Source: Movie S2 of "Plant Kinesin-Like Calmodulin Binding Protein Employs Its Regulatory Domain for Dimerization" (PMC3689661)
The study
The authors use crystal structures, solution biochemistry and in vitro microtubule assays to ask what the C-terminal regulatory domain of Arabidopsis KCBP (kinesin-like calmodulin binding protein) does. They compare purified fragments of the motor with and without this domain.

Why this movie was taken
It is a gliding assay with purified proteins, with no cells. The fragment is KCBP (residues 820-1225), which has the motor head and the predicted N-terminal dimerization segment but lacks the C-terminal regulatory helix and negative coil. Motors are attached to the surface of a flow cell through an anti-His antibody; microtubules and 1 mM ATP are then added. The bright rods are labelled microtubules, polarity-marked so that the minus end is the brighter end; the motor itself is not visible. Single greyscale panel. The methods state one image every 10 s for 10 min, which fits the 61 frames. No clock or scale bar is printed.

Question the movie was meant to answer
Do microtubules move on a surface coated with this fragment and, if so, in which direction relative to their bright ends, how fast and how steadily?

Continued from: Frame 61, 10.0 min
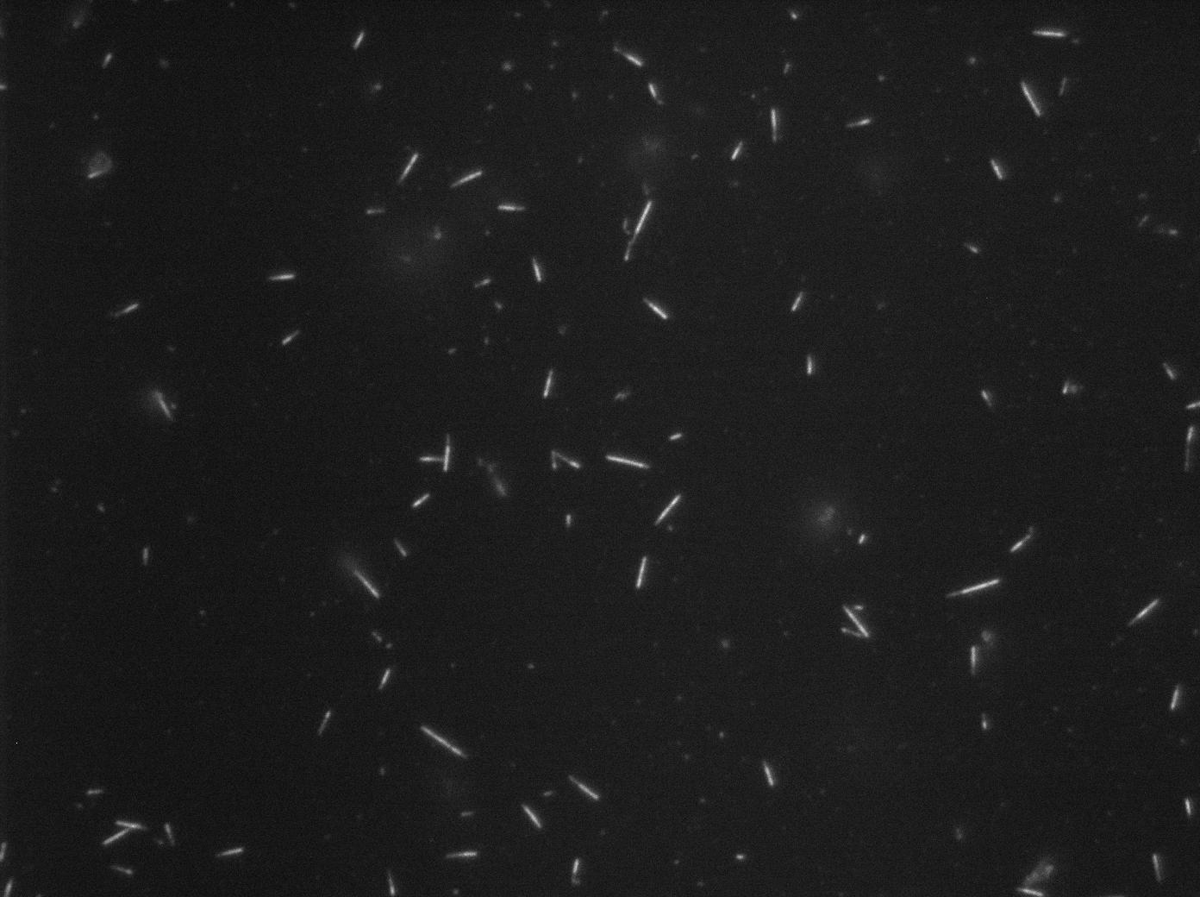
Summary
KCBP is a kinesin-14. Antibody holds this truncated fragment on the glass, so each ATP-driven step toward a microtubule's minus end should push the filament plus end first. Gliding was evident by 1.0 min. Filaments with readable polarity moved along their own axes on many headings, bright minus ends trailing, and none clearly reversed. One long filament covered nearly two of its lengths by 3.3 min, so successive motors probably engaged its leading end.

Motion was stop-and-go from early on. The first marked mover stopped at about 1.2 min, and nearly every mover stood almost still for at least a minute at some point, each at its own time. Some restarted, even late, so ATP had not run out. About two-fifths of the filaments never moved appreciably. From 4.2 min some movers met parked neighbours: one slid its tip over and then crept, one stopped with its tip across a neighbour's end from about 5.7 min, and one stopped against an upright rod from about 7.3 min. The long filament advanced only about a third of its length between 7.8 and 10.0 min. Landings from solution roughly doubled the surface population by 10.0 min.

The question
The movie answers this largely. It clearly shows that this fragment moves microtubules, and in the minus-end-directed sense: throughout the 10 minutes dim plus ends lead and bright minus ends trail on opposed headings, which flow cannot explain. About thirty movers had a clearly brighter end and it trailed, with no convincing exception; nearly uniform filaments give no direction.

Speed is only relative without a scale bar. In their best minute most good movers cover roughly half to one and a half filament lengths, and the longest filaments manage distances similar to short ones. Gliding is not steady: successive 10 s steps vary from almost nothing to several times the average, and stops last from under a minute to most of the movie. The head plus predicted dimerization segment therefore appears sufficient for directed gliding by many surface-bound motors. What the missing domain contributes needs the comparison fragment.

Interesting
1. *Movers stop, and some restart.* One short marked rod ran almost three of its lengths by about 2.7 min and then stayed parked to the end. Another stopped at about 1.2 min, held its place for over six minutes, glided about one length between 7.5 and 8.7 min, and stopped again. Since neighbours do not stop together, the cause is probably local: inactive, tightly bound motors or sticky glass could act as brakes. In kinesin-1 gliding assays, stuck tips are likewise attributed mostly to defective motors (PMC9719553). I am confident of the stops, not the cause. Vary motor density and surface blocking, and remove inactive motors by microtubule affinity before the assay.

2. *Contact may or may not stop a mover.* A resident slid out from under a filament that landed across it, and another drew clear of a rod it lay beside. The three movers followed running tip-first into a parked neighbour slowed or stopped while still touching it. But rods with a free path also stop, and the one that ended against an upright had already stalled short of it, so contact is a plausible cause, not a shown one. Score stopping rates with and without contact, against angle and motor density.

3. *Filaments accumulate.* Landings exceed departures, so the surface holds filaments firmly. The other movie from this study shows a similar rise, so accumulation may reflect the assay as much as this fragment. I am fairly sure of the accumulation and unsure of the reason. Measure landing and release rates for both fragments, with and without calcium-calmodulin, and on motor-free antibody surfaces.

